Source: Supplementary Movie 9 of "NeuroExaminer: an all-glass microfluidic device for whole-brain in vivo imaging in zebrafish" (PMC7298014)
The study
The authors build a glass microfluidic chip that holds a living zebrafish larva without agarose, in a natural upright position, and test whether brain activity can be imaged inside it by light-sheet microscopy. The chip exists in an open version (recess above the head) and a closed version (glass above the head).

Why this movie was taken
It tests faster volumetric imaging, using fewer planes than the 21-plane whole-brain recordings (0.29 Hz). A 6 days post fertilization Tg(elavl3:H2B-GCaMP6s) larva in the crystal (pigment-deficient) background, briefly treated with mivacurium chloride before loading, is in the closed chip. GCaMP6s is a calcium sensor in neuronal nuclei (greyscale, brighter when calcium rises). No stimulus is described. The five panels, left to right, are optical sections of the dorsal brain of the same larva, labelled 0, 10, 20, 30 and 40 µm. Volumes were taken at about 1.1 Hz; 335 frames cover about 300 s. Clock in min:sec, lower right. No scale bar.

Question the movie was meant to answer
At this faster rate, what image quality and what neuronal calcium signals are obtained in each of the five planes over time?

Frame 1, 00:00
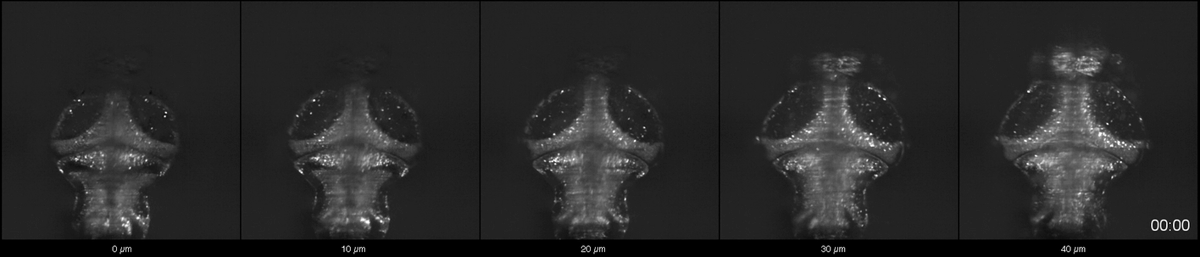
This is the brain of a 6-day-old zebrafish larva at work without a programmed stimulus, its muscles probably still quieted by mivacurium, which blocks acetylcholine receptors at the neuromuscular junction. Most neurons carry GCaMP6s on histone H2B, so each nucleus reports calcium that enters during firing and spreads into it. This signal typically takes seconds to fade, so about one volume per second should catch bursts but not single spikes.

The midbrain's optic tectum dominates. Its paired neuropils, where retinal axons meet tectal dendrites, are dark because they hold few nuclei; the scattered bright spots there are probably superficial interneurons. Periventricular neurons pack the midline and caudal margins. Behind them lie the cerebellum and hindbrain, and in the 30 and 40 µm planes a forebrain cluster, probably habenula or dorsal telencephalon, comes into section.

At 00:00, bright nuclei stud the tectal layer where it borders the neuropil, more densely on one side at 40 µm, while cerebellar nuclei glow on both sides, clearest in the shallower planes. Some of these neurons may be active, but uneven expression, or light-sheet illumination, could look the same. Brightening and fading over time will separate firing from constant brightness, and show whether distant neurons act together.

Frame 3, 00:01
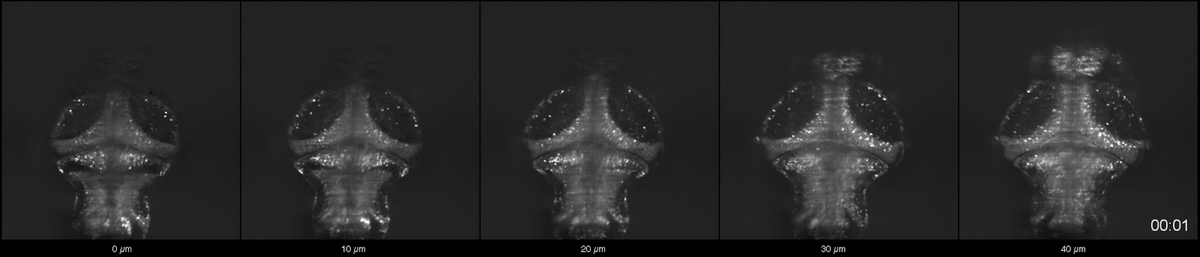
Superficial neurons in the tectal neuropil are starting to brighten, while hindbrain neurons are already coming down from earlier activity. Over roughly two volumes, scattered nuclei in the neuropil, clearest at 0 and 10 µm and toward its outer edge, gain calcium signal. The medial hindbrain at 40 µm loses about a tenth of its brightness over the same second. The tectal periventricular row, the cerebellar nuclei in the shallow planes and the compact caudal hindbrain group at 0 and 10 µm hold nearly steady.

Opposite changes in two regions cannot come from one change in illumination, so part of the brain's brightness already reports firing. For the steady nuclei this stretch cannot separate firing from uneven expression: nuclear calcium typically lags the spikes and takes seconds to clear, so a neuron that had just burst would still glow now, as would one that fires steadily or carries more sensor. Sparse spikes elsewhere would probably go undetected.

One guess is that the light sheet has just switched on and the larva sees it, since superficial tectal interneurons answer whole-field light changes with transient responses [PMC6418075]. The frames do not show the onset. The nuclei keep their positions in every plane, so later brightness changes in single nuclei can be read as calcium more safely.

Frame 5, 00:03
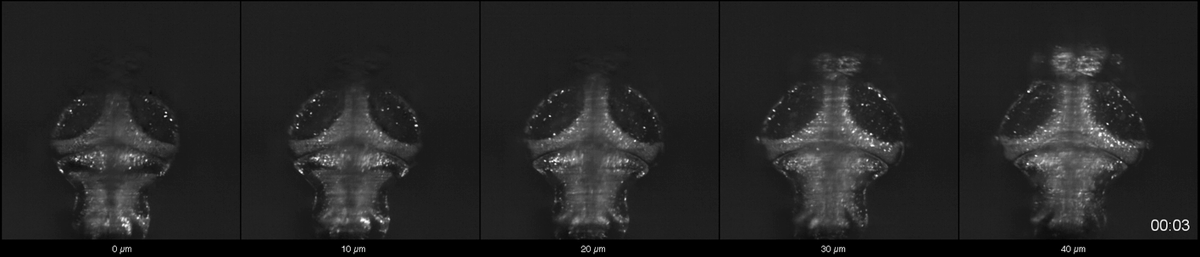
Medial hindbrain and tectal periventricular neurons are probably coming down from a burst that began before the movie, while superficial tectal neurons continue to gain calcium. At 40 µm, medial hindbrain nuclei lose about a fifth of their brightness over two volumes, and the dense periventricular row on the brighter side of the tectum loses about a twentieth. A gradual fade fits calcium being pumped out of the cytoplasm and draining from the nucleus while GCaMP6s slowly releases it. This favours recent firing over uneven expression alone for part of that brightness.

The tectal part of the evidence is weak. Background outside the brain also drops by about a tenth in every plane during these volumes, so stray light fell across the whole field and makes the tissue look dimmer than its calcium alone would. The hindbrain fall is larger than this drop can explain, and the superficial neurons brighten in spite of it, so both are probably real.

The caudal hindbrain group stays bright at 0 and 10 µm. Neurons in different regions are therefore at different points of their activity, some rising, some holding and some decaying. A later rise in the same tectal nuclei would confirm that they were active.

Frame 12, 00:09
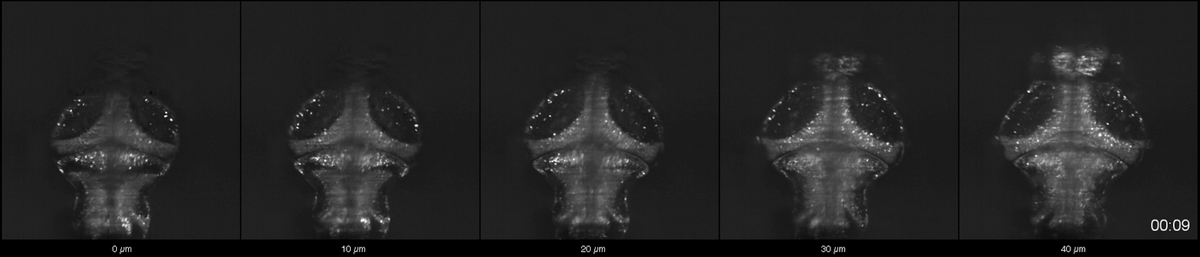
Superficial neurons of the tectal neuropil reach their peak as periventricular and hindbrain neurons keep losing calcium. In the neuropil of both sides many scattered nuclei brighten further and level off by about 00:09, roughly half of the bright ones rising clearly and a few falling. At 40 µm, the periventricular row on the brighter side fades gradually over these six seconds, leaving a few nuclei standing out, while lateral cerebellar and medial hindbrain nuclei also dim. The caudal hindbrain group at 0 and 10 µm begins to weaken.

Because one tectal population rises while its neighbours fall, neither bleaching nor dimmer illumination explains the pattern, although some bleaching may add to the decline. The slow decay fits calcium clearing from nuclei after firing stops or slows.

A response to the light sheet switching on is a reasonable guess: larvae see blue light, and superficial interneurons respond to whole-field light changes [PMC6418075], so both tectal populations could be answering the same onset with different delays. The frames do not show that onset. The hindbrain decline may belong to a separate spontaneous event that ended before or around the start.

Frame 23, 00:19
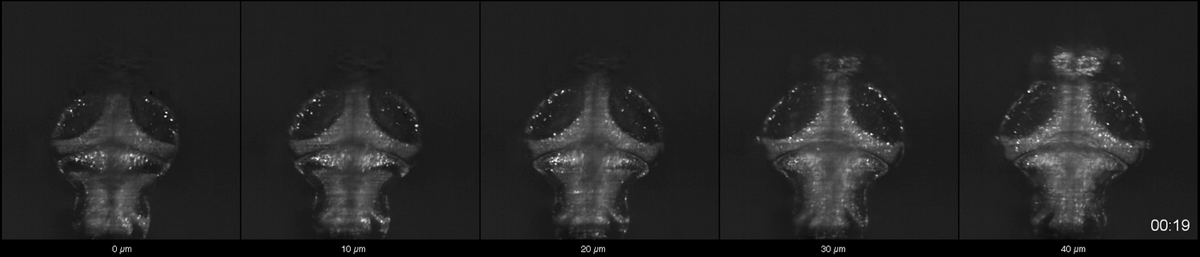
Hindbrain neurons appear to begin a new burst at the end of this interval, while the earlier activity keeps subsiding. At 40 µm, the medial hindbrain and adjoining cerebellar region stay dim until about 00:17, then many nuclei brighten together by 00:19. The tectal periventricular row in the same plane does not rise with them, and its glow continues to ebb slowly, which argues against a simple increase in illumination.

A fast rise after a slow decline is what calcium should do: channels admit it quickly during firing, while pumps and nuclear clearance remove it slowly. Hindbrain circuits drive swimming and eye movements, so this may be a spontaneous motor command, which residual mivacurium could keep from moving the muscles. No behaviour is recorded to test that.

The caudal hindbrain group at 0 and 10 µm has meanwhile faded markedly, so its earlier brightness was at least partly activity. The new rise needs later volumes to confirm it.

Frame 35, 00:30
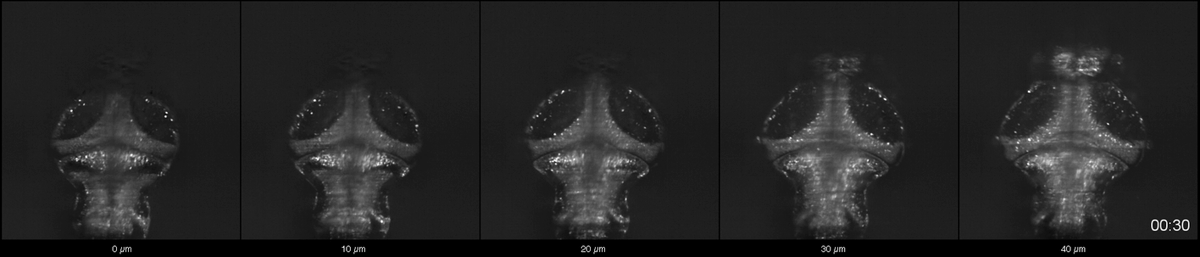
The hindbrain burst is confirmed, and different neurons join it at different times. At 30 µm, medial bands just behind the cerebellum are brighter by about 00:21 to 00:23 on both sides, somewhat more strongly on one, and stay raised. At 40 µm the medial columns farther caudally rise almost equally on the two sides. A compact group near the midline emerges around 00:23, peaks at about 00:26 to 00:28 and has partly faded by 00:30. Tectal periventricular neurons keep dimming in the same plane, so illumination cannot explain the rise.

The compact group's rise over several seconds probably reflects repeated spiking, with calcium building up in the nucleus faster than it clears; its partial fade suggests that firing has slowed. The sustained bands imply continued firing. Activation of both sides together fits a shared premotor drive better than the anterior hindbrain turning circuit, whose two sides are known to be active in alternation [PMC4841782].

The caudal hindbrain group at 0 and 10 µm does the opposite, reaching its lowest level around 00:26 while the deeper neurons are near their peak. That could be chance or suppression; one event cannot decide.

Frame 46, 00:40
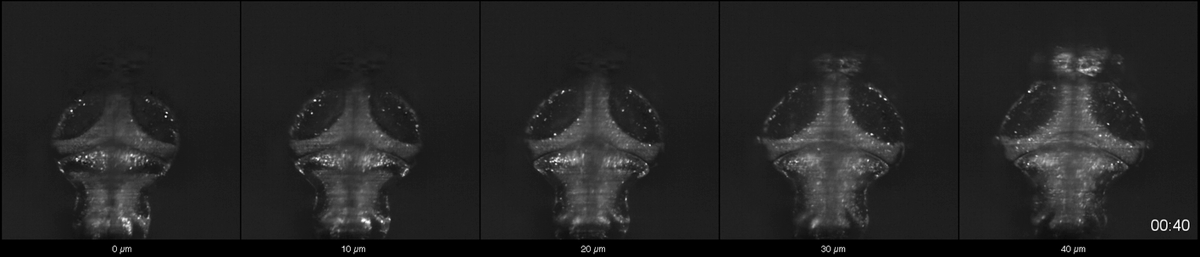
Activity in the hindbrain shifts from one population to another. At 40 µm, the medial hindbrain neurons that were bright at 00:30 fade gradually, with the adjoining cerebellum dimming less, and by 00:40 only scattered nuclei stand out. This decay over many seconds fits firing that has stopped or slowed while nuclear calcium drains. The sustained bands seen earlier were therefore not held indefinitely.

Two populations turn on as the medial neurons go quiet. At the lateral tips of the cerebellum, nuclei on both sides brighten at 10 µm, as do lateral cerebellar nuclei at 40 µm, and peak around 00:36 to 00:38. They may be granule cells receiving a copy of the motor command or a signal tied to its end. The caudal hindbrain group at 0 and 10 µm also returns: a compact cluster to one side of the midline brightens from about 00:34 to 00:36 and is still strong at 00:40. Because these cells rise while deeper neurons fall, neither bleaching nor a brain-wide illumination change explains both.

The handover could mean that the populations inhibit each other or take turns under shared drive, but one exchange could also be coincidence.

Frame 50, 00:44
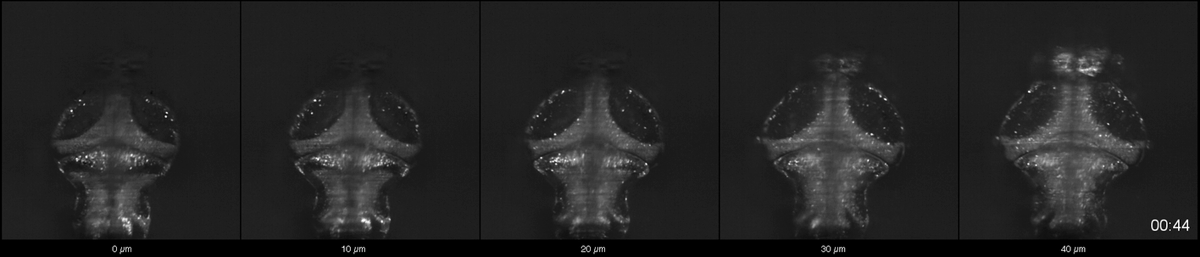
The caudal hindbrain group has probably passed its peak, and no other population clearly takes over. At 0 and 10 µm, the compact one-sided cluster stays strong through about 00:42, then looks slightly weaker by 00:44, most noticeably at 0 µm. Its neurons have thus glowed for roughly eight seconds since their rise. Repeated spiking could sustain that, but so could one short burst followed by slow nuclear clearance, and the modest fade cannot yet distinguish them.

At 40 µm, the medial hindbrain stays low and lateral cerebellar nuclei dim only slightly, so the deeper neurons do not rebound as the caudal group weakens. This neither repeats nor rules out the suggested alternation, because any return could come later. Tectal periventricular and superficial neurons hold nearly steady, so the caudal dimming is probably local calcium decline, although it is only a little larger than the flicker between volumes.

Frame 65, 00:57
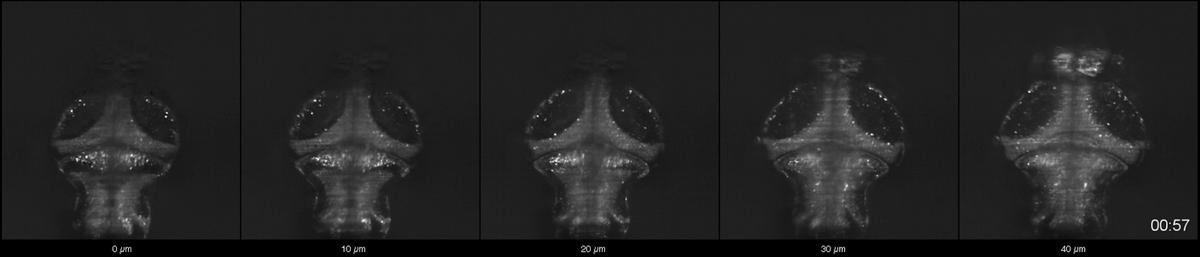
A small set of anterior hindbrain neurons switches on as the caudal group winds down. At 40 µm, one or a few nuclei beside the midline, behind the cerebellum, brighten by about 00:46 and stay raised. Around 00:55 they strengthen further, and nuclei at the matching position on the opposite side brighten too; scattered nuclei also stand out at 30 µm by 00:57. Tectal and cerebellar neurons stay nearly steady, so this is local calcium entry, probably renewed spiking.

One side leads by several seconds, yet both end up active together. This suggests shared excitatory drive or a connection across the midline at the second step, and fits poorly with strict left-right inhibition between these cells. A bilateral premotor command is one guess.

The caudal cluster at 0 and 10 µm fades progressively, confirming its decline. Deeper neurons rising as it falls makes a second exchange, but far fewer cells take part, so evidence for true alternation remains weak.

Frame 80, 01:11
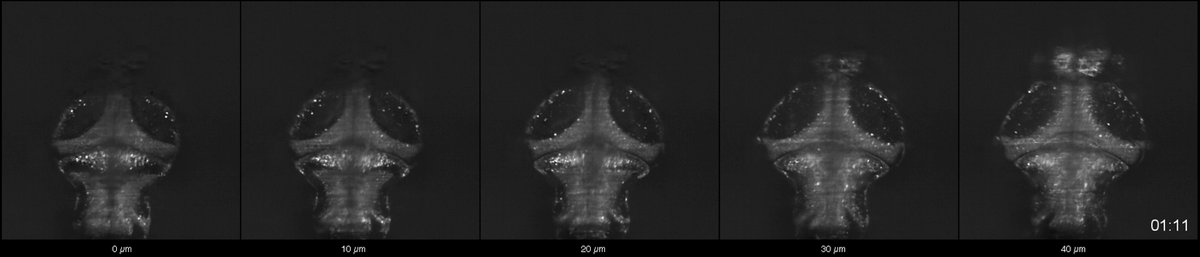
Activity in the anterior hindbrain neurons spreads into a larger population on both sides, stronger on one, then subsides. At 40 µm, the bilateral nuclei are still bright at 00:59. By 01:02 strips of cells running up to the cerebellar border and columns of nuclei extending caudally have brightened, with related nuclei at 30 µm. At the peak around 01:06 the opposite column has risen a little over half as much as the favoured one, and the medial cerebellum brightens too. By 01:11 the favoured column has lost about half of its rise.

Tectal neurons hold steady throughout, so this is local calcium entry, probably a burst recruiting connected cells along the hindbrain. Rise on both sides with a side bias suggests shared drive that reaches the two halves unequally, as a premotor circuit for swimming or gaze might produce, though no behaviour is recorded.

The caudal cluster at 0 and 10 µm sinks to its minimum around 01:05 to 01:09, just as the deeper neurons peak, and lateral cerebellar nuclei begin to brighten as the column fades. This is the same relation as in the burst near 00:28. The caudal cluster started to fall before these neurons fired, so their activity cannot have begun its decline.

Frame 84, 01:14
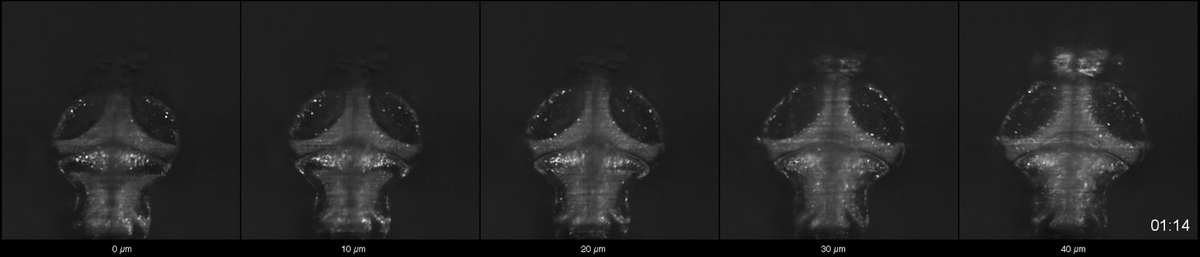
The caudal hindbrain cluster starts to recover as the anterior hindbrain burst winds down. At 0 µm, its brightness climbs steadily over these three seconds, by about a tenth, with little change yet at 10 µm. At 40 µm, the favoured column dims by roughly a sixth and the strip reaching the cerebellar border also fades. The slow tail after the faster recruitment fits nuclear calcium clearing once firing has slowed, although remaining bright cells could be firing at a low rate or simply carry more sensor. One lateral nucleus behind the cerebellum fades with the others and then brightens slightly in the last volume, which is too short to interpret.

The return is small, but it comes at the same stage as before 00:40: the caudal cluster rises once the deeper neurons have passed their peak. This second exchange supports opposed activity of the two populations, through release from inhibition or opposing shared drive, without showing which. Lateral cerebellar nuclei stay slightly raised. Tectal periventricular and superficial neurons hold nearly steady, so a change in illumination is not the cause.

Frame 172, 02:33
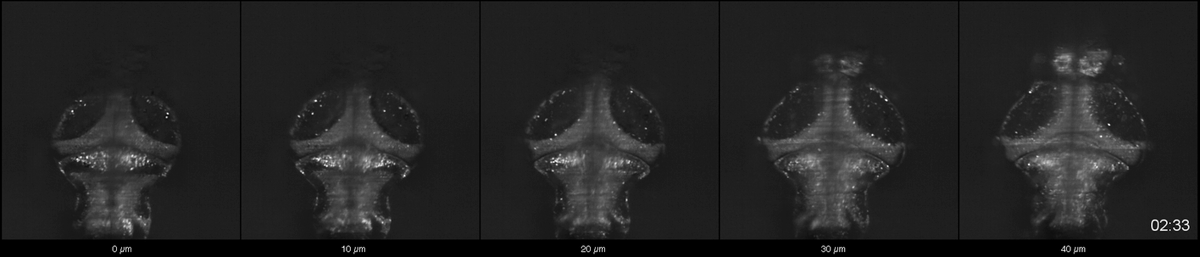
The hindbrain fires two more bursts, and the caudal cluster swings against them each time. A lateral nucleus behind the cerebellum first flares alone at 40 µm from about 01:15 to 01:19, so it can fire without the rest of the ensemble. Medial neurons on both sides then burst from about 01:37, peak near 01:42 and are quiet again by about 02:00. At 02:08 the same lateral nucleus and one tectal neuron brighten. From 02:13 a caudal column beside the midline becomes intensely bright, with related nuclei at 20 and 30 µm and a weaker column opposite. It peaks near 02:23, falls to about half by 02:29 and has mostly faded by 02:33.

The recurrence suggests a connected premotor ensemble with a stable side bias. Lateral cerebellar nuclei brighten after both bursts, near 01:54 and again at 02:33. They were at a minimum around 02:18, while the column was bright, so slow clearance from the burst cannot explain them. They may be granule cells receiving a motor copy or a signal linked to its end.

The caudal cluster at 0 and 10 µm is high near 01:26 and 02:00 and low around 01:47; at 0 µm it is low again around 02:20. At 02:33 it is rising again. It starts to fall before each burst, so opposing shared drive is more likely than inhibition from the medial column alone. Most tectal neurons stay steady, so illumination is not the cause.

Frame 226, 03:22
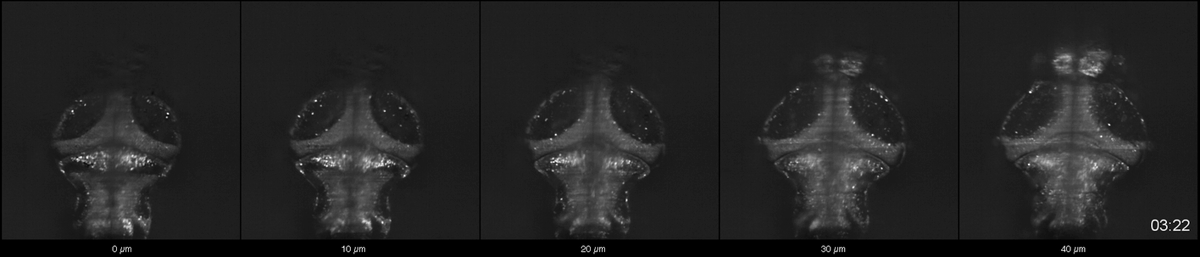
The hindbrain runs through its burst sequence again, this time in two stages. At 40 µm, the lateral cerebellar nuclei left bright at 02:33 fade by 02:49. Medial hindbrain neurons on both sides rise from about 02:51, the favoured side more, and hold for some 15 seconds. At about 03:12 to 03:14 the strip, column and lateral nucleus on that side brighten further, with related nuclei at 30 µm. By 03:22 the column has largely faded, and what look like the same lateral cerebellar nuclei shine again. They were dim while the column was bright, so they switch on as it ends. They are probably granule cells, perhaps receiving a motor copy or a signal tied to burst termination.

The caudal cluster at 0 and 10 µm brightens further to about 02:38, then fades to its minimum between about 03:00 and 03:07. At 0 µm it begins to climb again by about 03:10, while the column is still bright, and is strong at 03:22. The two populations therefore remain opposed, but the return does not wait for the column to finish, which fits opposing shared drive better than simple release from inhibition.

Lateral hindbrain clusters on both sides also become modestly brighter from about 02:50. Tectal neurons stay mostly steady, apart from a brief brightening at one caudal-lateral edge around 02:41.

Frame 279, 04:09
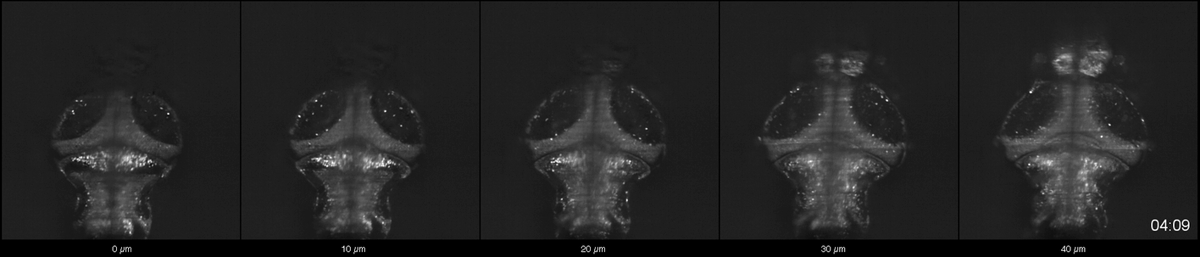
The hindbrain repeats its burst, now after a long prelude in a few anterior cells. At 40 µm, the lateral cerebellar nuclei lit at 03:22 fade by about 03:31. A few medial cells on both sides just behind the cerebellum then rise between 03:33 and 03:44 and hold, while the one-sided caudal column only flickers, with small rises near 03:33 and 03:39 that die away by 03:49. The column ignites from about 03:53 and peaks near 04:01, with related nuclei at 30 µm. Holding without recruitment and then sudden spread suggests that recurrent excitation must cross a threshold, or that a further input arrives. By 04:09 the column has lost about two thirds of its rise, while the strip near the cerebellum stays bright.

Medial cerebellar nuclei on both sides brighten with the burst and peak around 04:04 to 04:07, a few seconds after the column. The far-lateral nuclei stay nearly dim, so the late lateral signal is much weaker this time.

The caudal cluster at 0 and 10 µm fades from 03:22 to 03:42, mostly before the column lights, stays low at 0 µm until about 04:00 and is rising by 04:09. Its decline cannot be started by the column. Lateral hindbrain clusters on both sides step up during the burst and do not fall back. Most tectal neurons stay steady.

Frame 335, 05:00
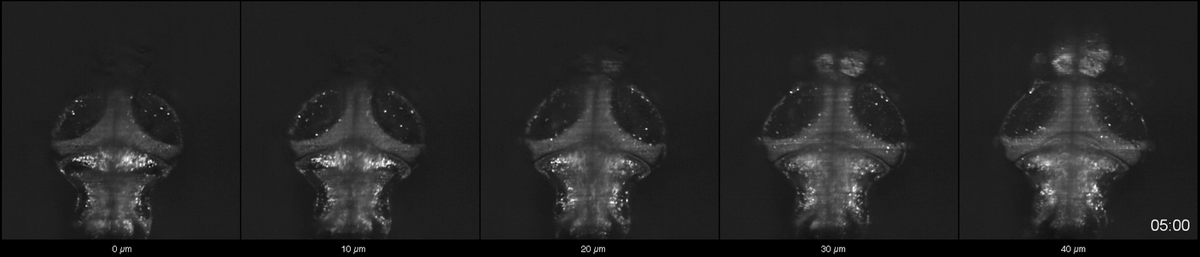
Lateral hindbrain neurons on both sides ramp up slowly and come to dominate, while the medial ensemble fires one smaller burst. At 40 µm, the caudal column rises from about 04:18, peaks near 04:27 with a much weaker rise on the opposite side, and has lost about half of that by 04:35, so the ensemble can burst without its long prelude. Lateral hindbrain clusters climb from about 04:16, pass through the burst without pausing and level off around 04:52 to 05:00. They brighten in every plane. Superficial cerebellar nuclei at 0 and 10 µm also reach their brightest level, and cerebellar nuclei on the favoured side join at 40 µm from about 04:48.

A bilateral rise over some 35 seconds suggests sustained firing under shared drive, perhaps a change in arousal or returning sensory feedback as mivacurium wears off; neither is tested. The brain does drift by a few micrometres, so that each plane increasingly shows what lay in the next deeper one. Those deeper planes were dim at the lateral clusters earlier, so drift cannot produce the rise at 0 to 30 µm. The tectum is steady, which argues against illumination.

The caudal cluster at 0 and 10 µm is high around 04:13, falls as the medial neurons burst and recovers partly from about 04:42. Opposed activity continues, though with smaller swings.

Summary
The larval brain keeps working without a programmed stimulus, and nuclear GCaMP6s reports its firing as fast rises and slow fades. In the first 9 seconds superficial tectal neurons brighten while periventricular tectal and medial hindbrain neurons fade; a response to light onset may contribute, along with some bleaching and a field-wide drop in background at about 00:03. Medial hindbrain neurons then burst repeatedly, starting near 00:18, 00:57, 01:37, 02:13, 02:52, 03:56 and 04:20. Both sides take part, almost equally at first and then with a consistent bias to one side, probably through recurrent excitation among premotor cells. A superficial caudal hindbrain cluster swings against them in every cycle. Lateral cerebellar neurons brighten some 7 to 12 seconds after the first five medial peaks and only weakly after the burst near 04:01. Lateral hindbrain neurons on both sides step up with the later bursts and climb steeply from about 04:16. The brain drifts by roughly 6 µm sideways and a few micrometres in depth, too little to explain that climb.

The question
The movie answers this partly. At about 1.1 Hz, all five planes show many individual nuclei, although densely packed ones merge. The 0 and 10 µm planes capture the superficial cerebellum and the caudal cluster (00:00, 00:41, 01:26, 02:38). The 20 µm plane shows the same medial hindbrain bursts as the deeper planes with about 60% of the brightness change, some of it perhaps out-of-focus light. The 30 µm plane shows hindbrain sequences (00:21 to 00:28) and, with 40 µm, includes forebrain. The 40 µm plane shows the richest bursts (00:28, 01:06, 02:23, 03:13). Bursts lasting seconds are followed well, with medial hindbrain signals decaying with a time constant of about 6 s; single spikes and exact firing order are not. Slow depth drift gradually changes which cells each plane samples. Without faster or slower recordings, or a larva outside the chip, sensitivity and the benefit of speed cannot be measured.

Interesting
1. Medial hindbrain bursts begin every 36 to 40 s for the first five events, then irregularly. The caudal cluster is opposed to them throughout (correlation about -0.7) and is highest roughly 13 to 19 s after each medial peak. It starts to fall before the medial neurons fire, so opposing shared drive fits better than inhibition by the medial column alone. I am confident of the opposition, but not of a true oscillator or its function. The anterior hindbrain turning region alternates between left and right [PMC4841782]; this ensemble fires on both sides together, so turning is not the obvious reading. Longer recordings with eye or motor-nerve recording, and ablation of either population, would test it.

2. Lateral cerebellar neurons brighten after the medial peak, while dim at the peak itself. They could be granule cells receiving a motor copy or a termination signal. I am confident of the order over five cycles, but not of cell identity. A granule-cell marker and silencing of the medial column would help.

3. Lateral hindbrain neurons brighten on both sides late, perhaps through arousal or returning sensory feedback as the paralysis wears off. At 0 to 30 µm the rise far exceeds what depth drift could bring into section, so it is probably real firing; its cause is unknown. A second, calcium-insensitive nuclear label, movement recording and sustained paralysis would separate these.

